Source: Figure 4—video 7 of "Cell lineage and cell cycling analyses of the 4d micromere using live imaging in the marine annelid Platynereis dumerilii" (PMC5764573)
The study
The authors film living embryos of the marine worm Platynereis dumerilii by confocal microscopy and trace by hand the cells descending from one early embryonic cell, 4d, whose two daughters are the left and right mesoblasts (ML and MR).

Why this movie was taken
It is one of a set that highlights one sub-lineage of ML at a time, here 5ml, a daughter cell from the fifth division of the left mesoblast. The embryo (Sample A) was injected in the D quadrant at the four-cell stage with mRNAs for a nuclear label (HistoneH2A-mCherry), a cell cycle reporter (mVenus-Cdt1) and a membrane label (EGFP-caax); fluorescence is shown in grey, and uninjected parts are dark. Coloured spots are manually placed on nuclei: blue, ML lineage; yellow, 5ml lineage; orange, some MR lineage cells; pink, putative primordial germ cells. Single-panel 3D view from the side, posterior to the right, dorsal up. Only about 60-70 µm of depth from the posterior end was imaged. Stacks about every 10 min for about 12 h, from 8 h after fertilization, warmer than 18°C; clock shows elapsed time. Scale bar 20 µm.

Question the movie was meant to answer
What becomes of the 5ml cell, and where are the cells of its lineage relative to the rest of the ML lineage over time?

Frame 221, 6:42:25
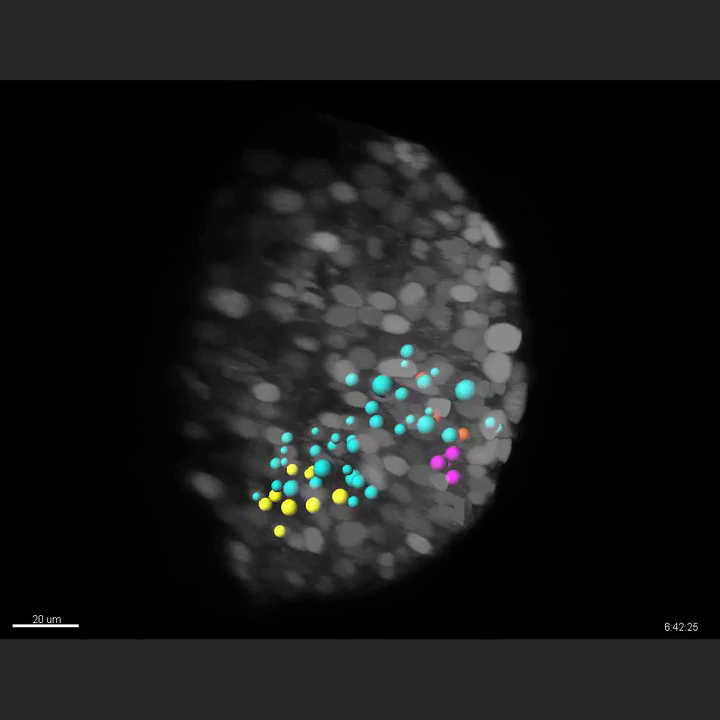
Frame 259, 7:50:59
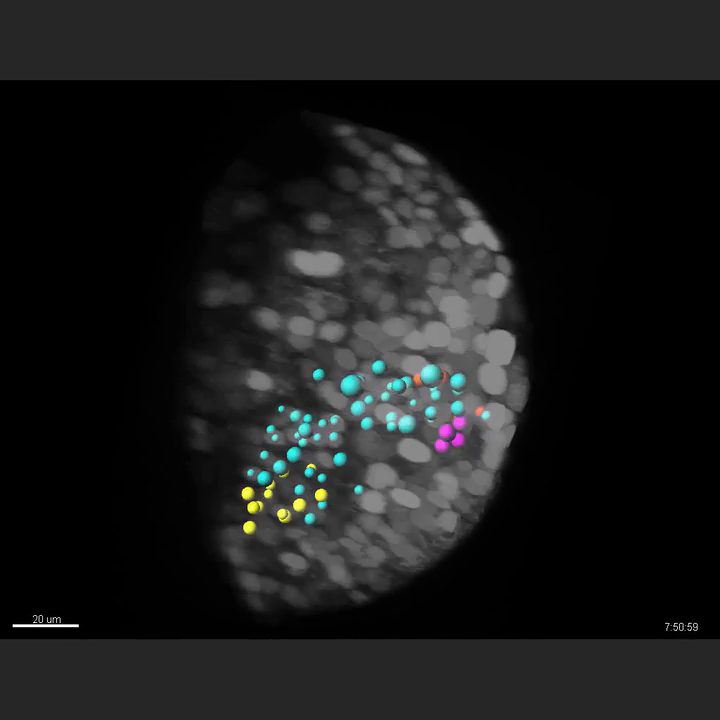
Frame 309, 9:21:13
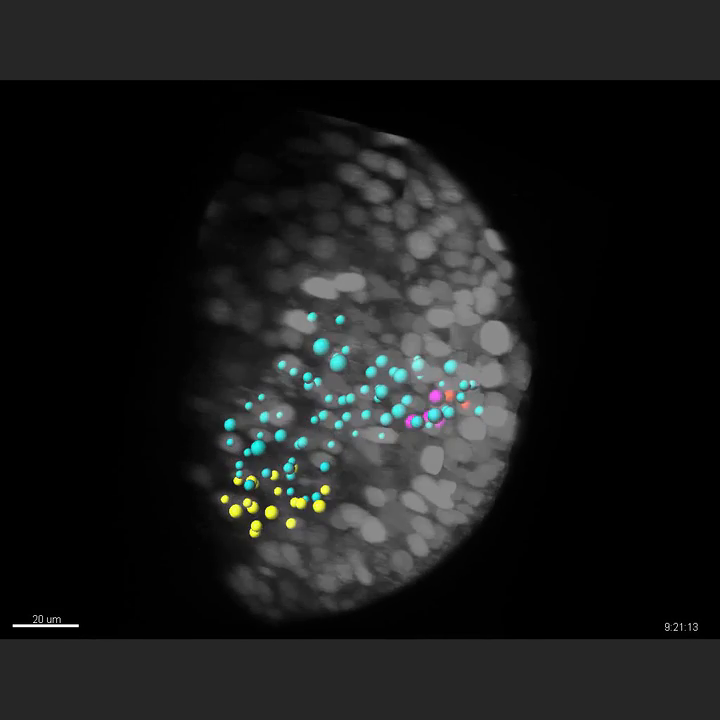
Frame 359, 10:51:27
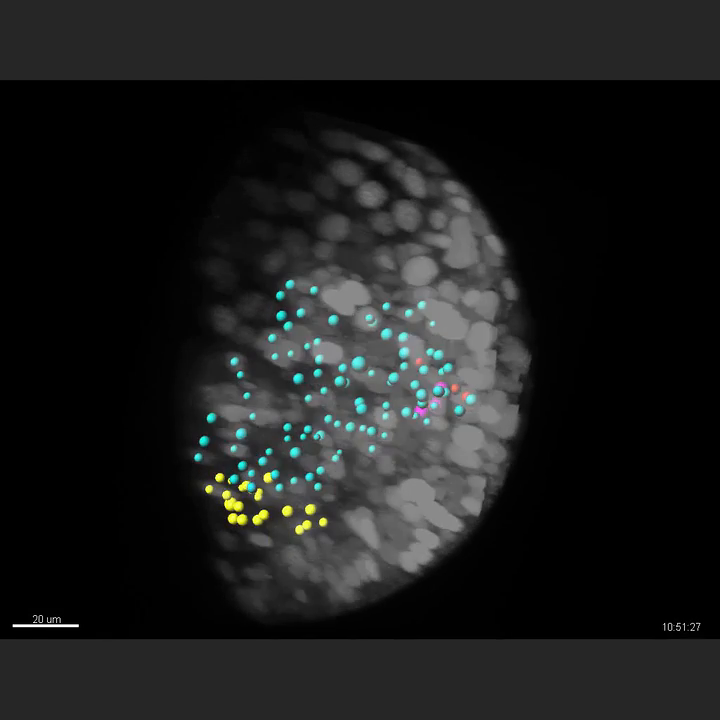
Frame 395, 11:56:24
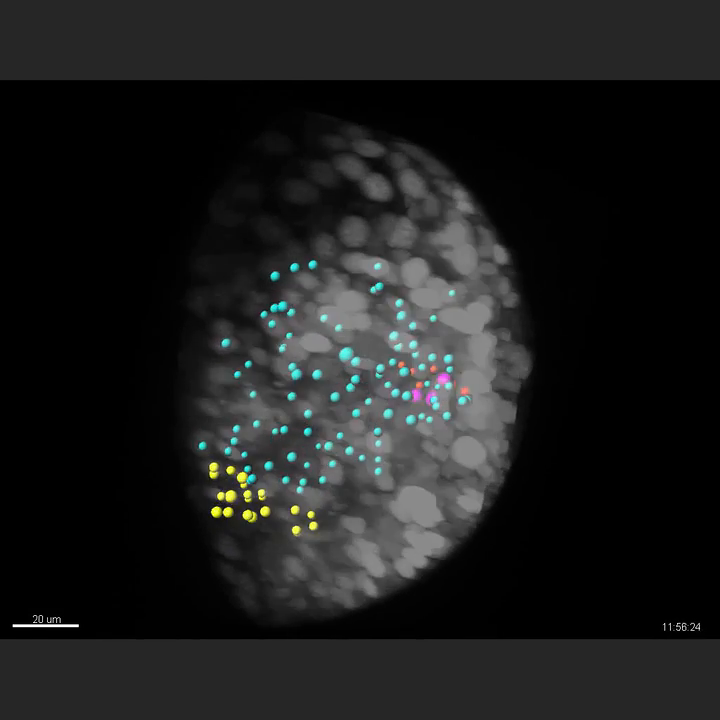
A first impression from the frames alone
Undivided putative germ cells move dorsally into the ML/MR posterior group against a nearly fixed landmark. Seen: four germ cell marks never increase, yet between 6:42 and 9:21 they rise by roughly 14-15 µm relative to a large round unmarked nucleus at the posterior surface that hardly moves. They change from a cluster ventral to the posterior ML cells to one lying among them. Whole-embryo rotation should also move the landmark, although depth could confuse this. Inference: active migration, or transport by deep tissue sliding under the ectoderm. The movement coincides with the start of the dorsal mesoderm spread.

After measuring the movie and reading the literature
Germ cell precursors turn upward and tuck inside
In one worm embryo, all four non-dividing germ-cell precursors reverse their downward course, rise 12-21 micrometres beneath a nearly stationary surface and end packed among mesoderm cells that partly move with them, a path the source paper already draws.

First, what could not be tested: whether the germ cell precursors crawl or are carried. That needs 3D vectors, protrusions or ablation, none of which these projected, manually marked movies provide. Everything about the path comes from one embryo.

Platynereis sets aside four putative germ cells before gastrulation. The first reader saw them rise dorsally past a surface nucleus and come to lie among posterior mesoderm cells.

The movement is real. Four of four cells rise, by 12 to 21 µm, between about 6.6 and 9.1 h. Their mean rise is 16.5 µm in the main movie and 16.5 and 19.3 µm in the dedicated posterior and lateral movies, with 5 µm inward. Five of five usable surface measurements stay within 3 µm dorso-ventrally, though three further tracking attempts failed. Drift, rotation and a depth illusion are therefore unlikely. The whole course is a hook: about 34 µm ventrally, a pause with inward movement, the dorsal rise, then slowing. The marks never exceed four, and raw close-ups show the nuclei.

How far is it shared? Against the two nearest right mesoblast marks, almost fully at first: 0.94 of the speed overall, falling to 0.70 in the second half. Against the posterior left marks, about half, 0.22 to 0.63 by window. So the right-hand neighbours largely travel with the germ cells while the left-hand ones are overtaken. Internalisation with the converging posterior group is my preferred inference, but the overtaking leaves room for active movement. Marks were matched by position through divisions, in one view. Two of six nearby unmarked nuclei went ventrally instead, possibly by tracking error.

The proposed coincidence with dorsal mesoderm spread does not hold: that edge advances about 6 µm during the rise and about 22 µm afterwards, when the germ cells move only 4-5 µm.

The source paper already presents the finding. Figure 3 follows these same cells and draws the surface descent and the inward, dorsal hook; the text describes surface travel, then internal positioning as a bridge between the bands. Figure 4 supplement 1 shows them midway, at 8:10, and Figure 5 with its supplement shows the final contact with 8ML and 8MR cells in three of three samples. Figure 7 shows their arrest. Earlier fixed work, which I opened, found the same endpoint at 24 hpf.

What is left is measurement: the size of the rise, its unequal sharing with neighbours, and its timing. Tracking germ cells and neighbours in 3D in Samples B and C would settle it. I score it as in the source paper, of low residual interest.

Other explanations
1. Active, self-propelled migration. For: they outrun ML neighbours throughout and MR neighbours late, and end intermingled. Against: much of the movement is shared with MR marks; cells look round in Figure 3 supplement 1, though too coarse to exclude protrusions. As main cause about 20%; as a contribution not excluded.

2. Whole-embryo rotation or drift. Against: surface nuclei nearly still in both views. About 2%.

3. Projection or depth effect. Against: dorsal shift agrees in two orthogonal views. About 3%. The neighbour comparison is more exposed to this, being from one view.

4. Manual mis-tracking. Against: nuclei visible in raw close-ups at 6:30, 8:10, 9:50 and 11:30; same end arrangement in 3 of 3 samples; non-cycling mVenus trace for a pPGC. Signal weakens late, as the legend admits. About 5%.

5. Coupling to the dorsal mesoderm spread (first reader's timing). Against: dorsal ML edge advances about 6 µm over 6.7-9.0 h while pPGCs rise 16.5 µm, then about 22 µm over 9.0-11.7 h while they move 4-5 µm. The spread is already slowly under way, so overlap exists but the peaks do not coincide. About 5%.

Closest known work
PMC5764573 (source; opened): same embryo, cells and drawn path. Left over: displacement numbers, neighbour sharing, timing against mesoderm spread.

PMC3348064 (Rebscher 2012; opened): four cells born at 6-8 hpf, undivided, postero-ventral at the base of the mesodermal bands at 24 hpf. Same endpoint in fixed larvae; says the fate of these cells during gastrulation could not be traced directly by immunohistochemistry. Also cites Branchiostoma PGCs moving to and blending with the growth zone.

PMC3724503 and PMC4673862 (Crepidula 4d fate map; Crepidula gastrulation): search results only, not opened.

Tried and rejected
Automatic nucleus tracking kept 15 of 149 (posterior) and 7 of 83 (lateral) nuclei, some with implausible jumps, so no full flow field. Linking individual coloured marks mostly failed through overlap and division; MR and ML marks were compared by position instead. Three surface nuclei were lost. Bootstrap intervals for the sharing ratios (MR 0.86-1.02, ML 0.40-0.57) are not used as errors: many frames repeat one time point, and the time windows vary more widely. Coincidence with the dorsal mesoderm spread tested and not supported. Samples B and C unannotated and partly saturated.

